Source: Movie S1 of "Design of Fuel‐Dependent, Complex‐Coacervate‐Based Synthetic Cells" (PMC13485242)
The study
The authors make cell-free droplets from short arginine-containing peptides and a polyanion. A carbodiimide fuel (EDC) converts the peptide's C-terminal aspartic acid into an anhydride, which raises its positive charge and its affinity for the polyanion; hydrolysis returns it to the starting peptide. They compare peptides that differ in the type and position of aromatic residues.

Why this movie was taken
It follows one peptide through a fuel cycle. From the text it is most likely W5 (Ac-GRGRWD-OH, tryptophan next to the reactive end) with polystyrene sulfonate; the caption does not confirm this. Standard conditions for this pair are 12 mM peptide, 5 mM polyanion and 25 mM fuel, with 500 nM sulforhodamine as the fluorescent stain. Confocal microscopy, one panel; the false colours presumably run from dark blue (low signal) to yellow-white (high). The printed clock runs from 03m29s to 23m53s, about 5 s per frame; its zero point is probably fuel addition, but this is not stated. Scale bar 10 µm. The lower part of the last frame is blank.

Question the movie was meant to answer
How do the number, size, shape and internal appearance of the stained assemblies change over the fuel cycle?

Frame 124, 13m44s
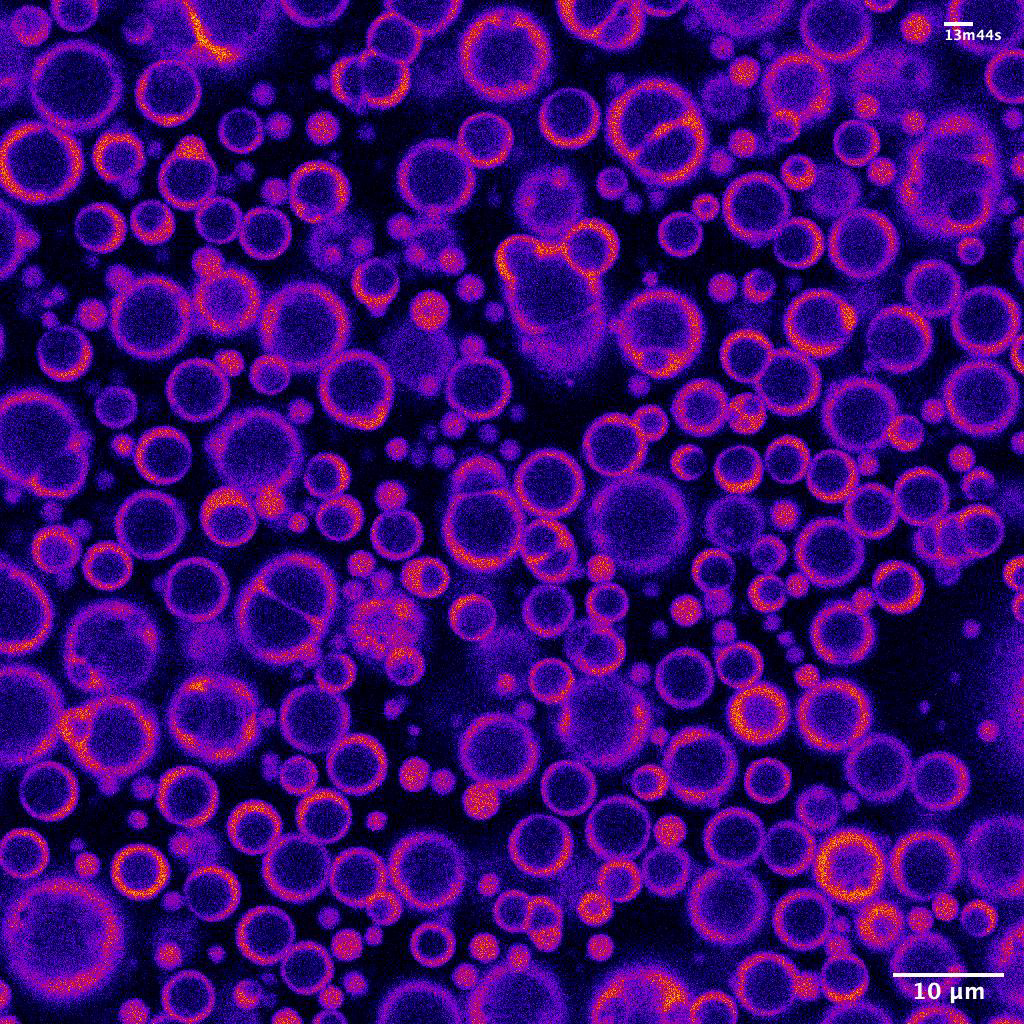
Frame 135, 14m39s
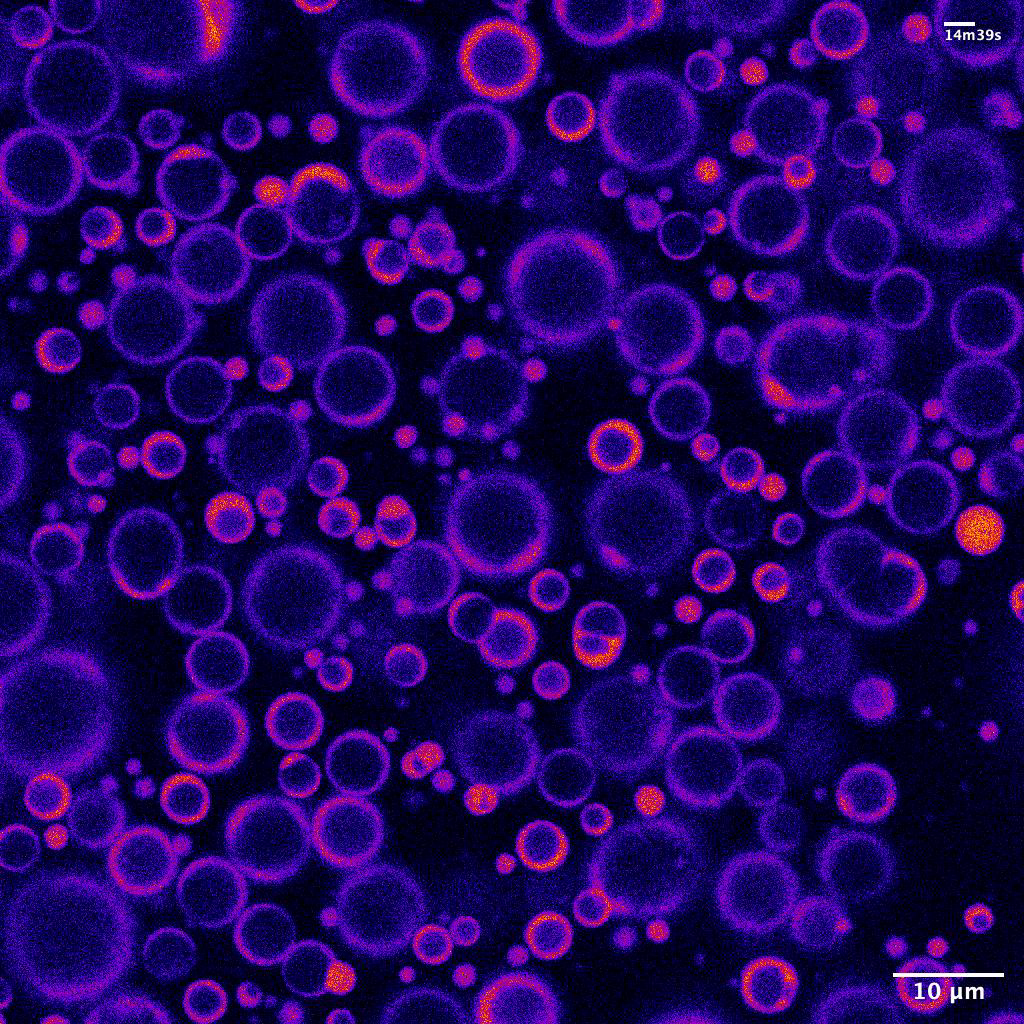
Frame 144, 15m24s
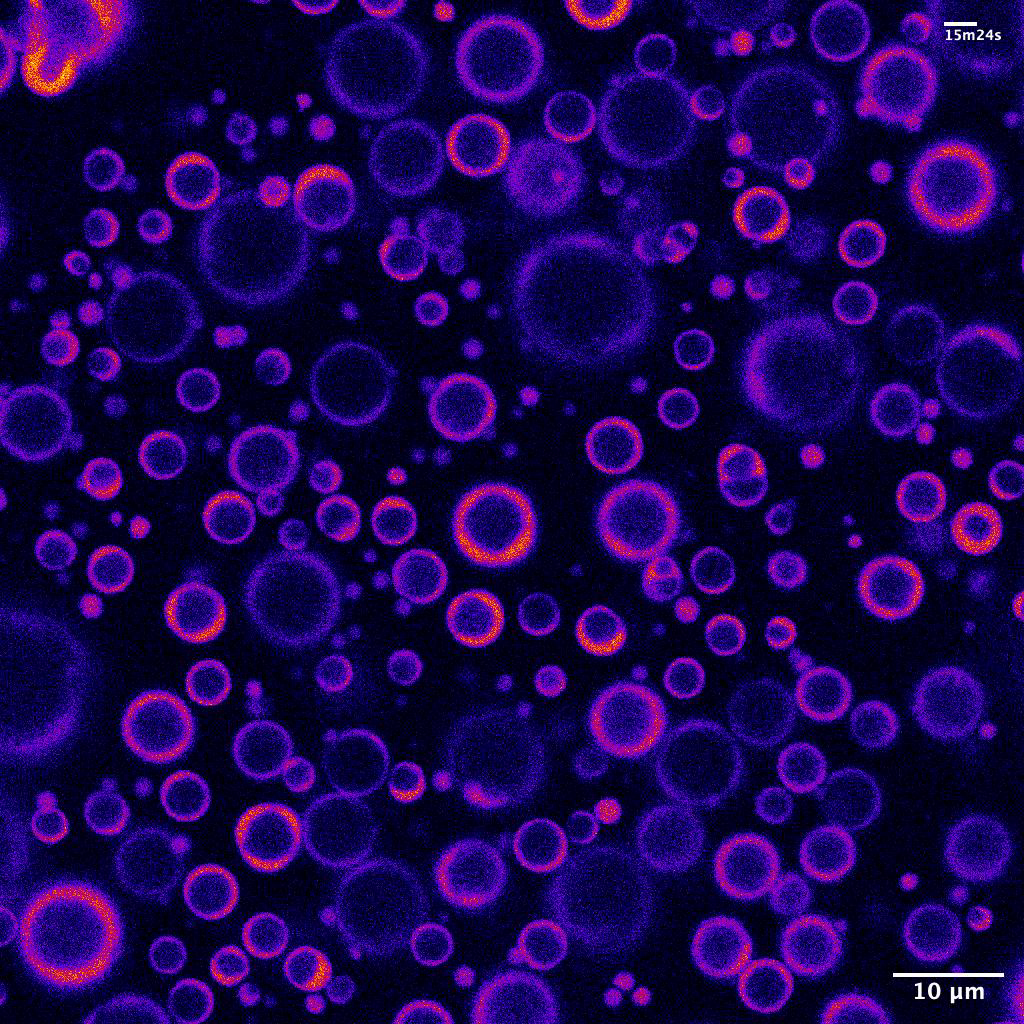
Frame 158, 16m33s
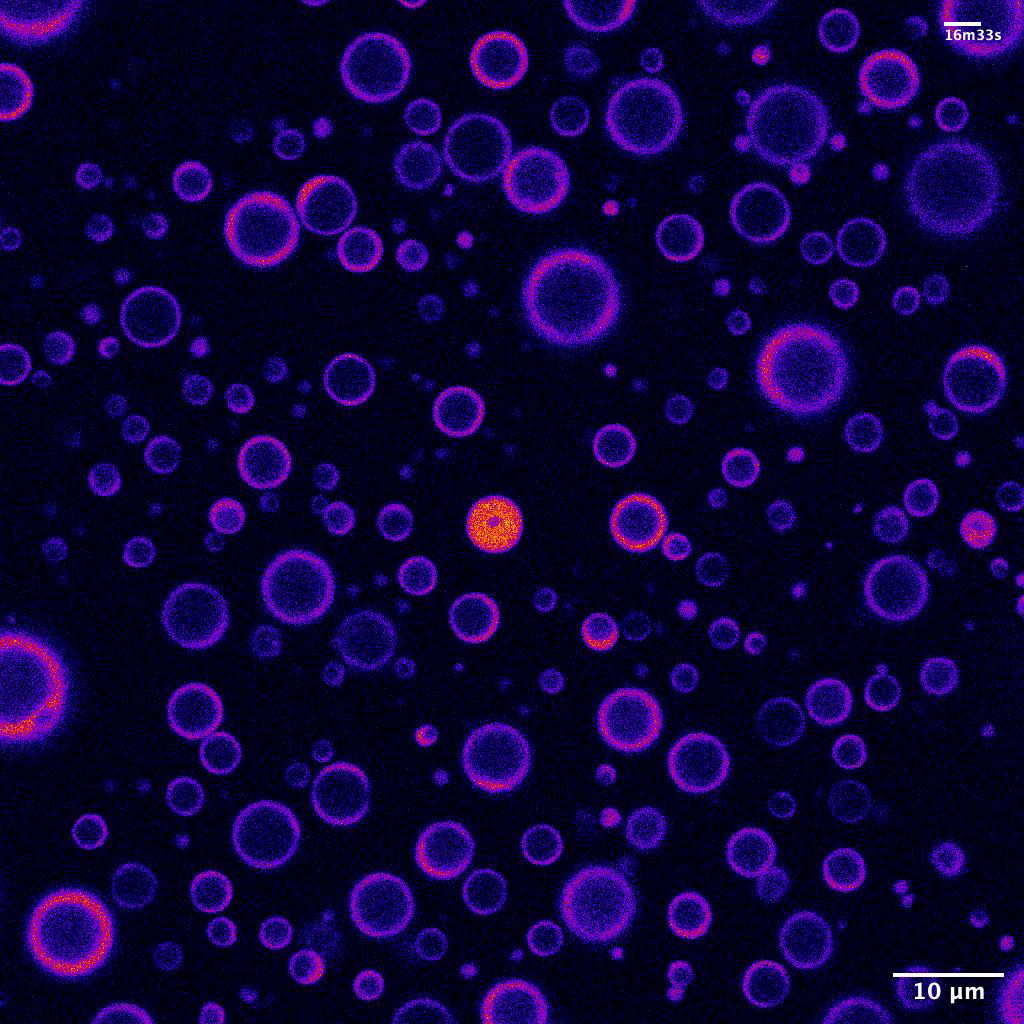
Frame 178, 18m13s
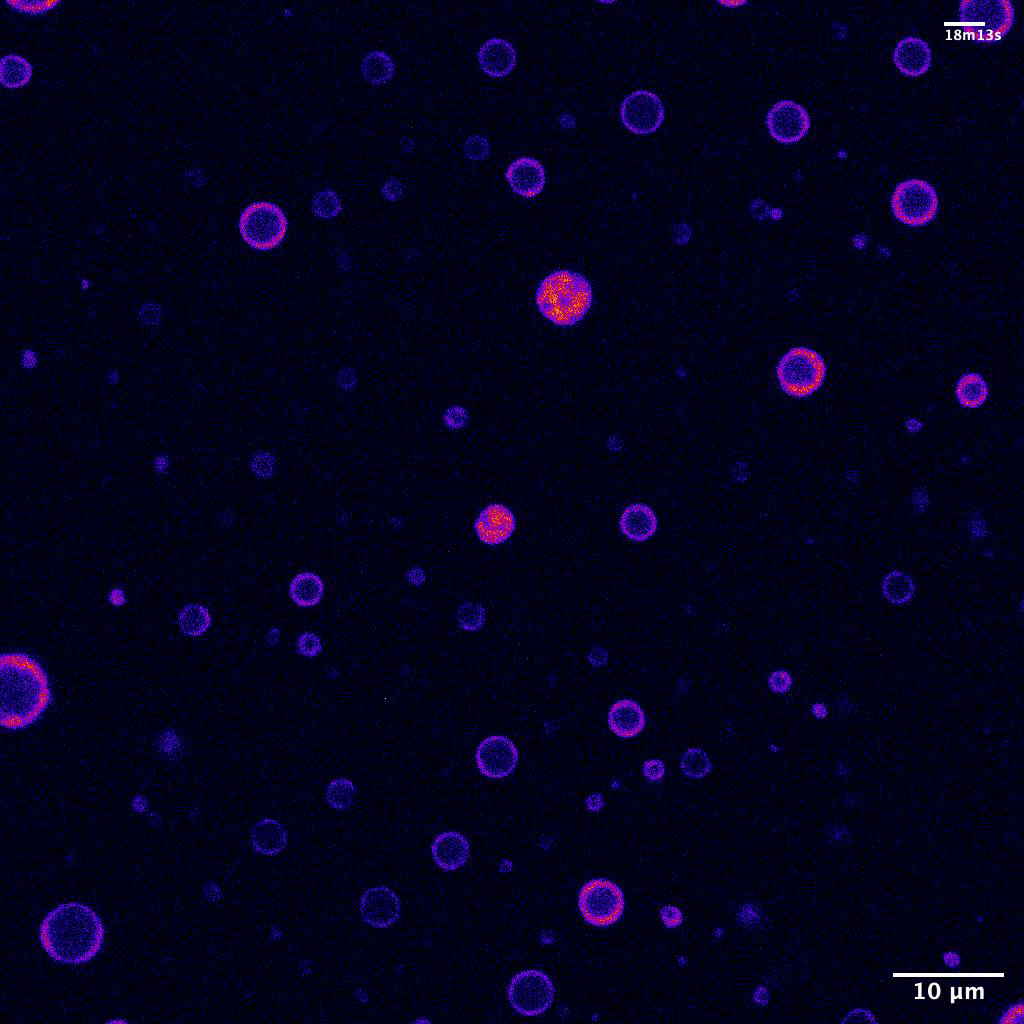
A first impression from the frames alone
Single coacervate shells vent, reseal and refill more than once without breaking apart. Seen: shells contract within about 5 to 15 s while their walls thicken and brighten, then some widen and thin again. The lower-left shell contracts twice, and one shell right of centre completes a cycle in about 35 s. Dense material is kept and recompacted, so dissolution or focus alone cannot explain the thicker, brighter walls. Known: related carbodiimide-fuelled shells can expel their interior and collapse. Inference: a pore opens, dilute phase escapes and interfacial tension closes the wall before emptying is complete. That would make each shell a relaxation oscillator driven by internal release of dilute phase. The shared peptide chemistry does not explain why walls reseal here instead of ending as open crescents.

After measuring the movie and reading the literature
Hollow droplets deflate in repeated steps and reseal
As their fuel runs out, hollow droplets suddenly shrink to smaller, brighter hollow spheres, and 37 of the 79 that were scored as shrinking did so two to four times, swelling slowly in between; the same laboratory had already reported shells of this kind repeatedly expelling their interior.

As fuel runs down, the droplets hollow out and, from about 13.5 minutes, many shells deflate in steps. The lower-left shell drops from 5.9 to 4.5 µm in radius within about 15 s, brightens threefold, widens and dims for about a minute, then drops again: at least four steps, so the first reader undercounted. The right shell of the central pair makes at least three. Automatic scoring found 125 contractions in 79 shells, out of 216 tracks; 37 of the 79 contracted more than once. Intervals are typically 77 s, and in 42 of 46 the shell regrew by over 5%.

Several measurements limit this. The same criteria reversed gave 31 expansions, 19 of them before frame 140; from then on it is 89 contractions against 12. Walls brighten but do not measurably thicken. Stain retained is about 84% at the median, yet many second contractions keep only 50-70%, and one first contraction gives 208%, so the optical section contributes. Two of the four hand-traced shells filled in at their second contraction. A cavity remained in all 125 scored events, at a median 28% of its volume, but scoring requires a surviving ring.

Focus alone is unlikely: non-event neighbours were not shrinking at the median, centres hardly moved, and small sharp shells behave the same way. The likeliest account is venting: the wall opens, interior escapes, the liquid closes again. That is inferred. No pore is visible at 5 s per frame, and outflow and true volume could not be tested. Wall brightness before contraction varies threefold, so a single rupture threshold is not supported.

The RNA movies do not repeat the cycle. In S3, 28 of 135 tracks contracted and one was scored twice; shells keep folds and later open into crescents. In S2, none of 45 tracks was scored; shells distort and fragment. Conditions differ in more than the polyanion, and there is no second pSS movie.

The source paper says vacuolised W5 droplets 'shrank abruptly before dissolution'; Figure 1 shows stills only. The laboratory's 2023 paper already reports that the interior is expelled when the wall is too thin, collapsing the shell into a droplet, 'repeatedly' until dissolution. Vacuole growth and popping is also known in DNA droplets and electrically driven coacervates. What is left is that the scored shells stay hollow, with counts and intervals. The finding is real, largely anticipated and of modest interest.

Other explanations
1. Movement through the optical section or focus. Against: non-event neighbours have median radius ratio 1.04, centres move little (median shift 17% of the radius change), the reduced radius persists, small sharp shells behave alike. For: broad blurred walls of large shells, and stain ratios above 1, show that geometry contributes to brightening. As the whole cause: about 5%. 
2. Rapid water loss through an intact wall. Not excluded without a tracer; sudden unsynchronised jumps in one bath fit rupture better. About 10%. 
3. Fusion with reshaping. Seen at frames 143-148, but most contracting shells are not fusing. About 3%. 
4. Dissolution alone. Cannot give a brighter wall and later regrowth, though late events do lose stain. About 1%. 
5. Display or laser change. Methods allow laser increases late in the cycle, but jumps are single-shell. About 1%.

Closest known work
Nearest, opened: PMC10582082, same laboratory. Peptide/pSS droplets become shells when carbodiimide runs low; 'the vacuole interior could also be expelled if the surrounding coacervate phase was too thin, leading to the collapse of the spherical shell into a droplet (Fig. 2e). This process was observed repeatedly until the coacervate-based droplets fully dissolved.' Same: polyanion, carbodiimide-fuelled starvation, proposed trigger, repetition. Left as new: scored contractions that end as a smaller hollow shell, the slow regrowth, and the counts and intervals. Its Figure 2e and movies were not viewed and may already show this.
PMC10275875 (opened): enzyme-cut DNA droplets, cycles of vacuole growth and popping over tens of minutes.
PMC4756681 (opened): coacervates in an electric field, repeated vacuole growth and expulsion with expansion and contraction, lifetime about 5 s.
PMC13031873 (opened): persistent shells with DNA; no venting cycle in the passages found.
PMC4197780 (abstract only): swell-burst cycles of lipid vesicles; lipid membrane instead of a coacervate wall.

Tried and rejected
First long tracking run gave no output. A loose detector gave 207 contractions and 138 opposite events, too many mis-tracks, and was discarded; the stricter one gave 125 against 31. Wall thickening: measured, not found. Single critical wall brightness: looked for, not found. Focus, drift, saturation and display changes rejected as the main cause, though focus contributes to brightening of large shells. The detector does find single contractions in S3 (29), but folded shells are harder to follow, so repeats there could be missed.

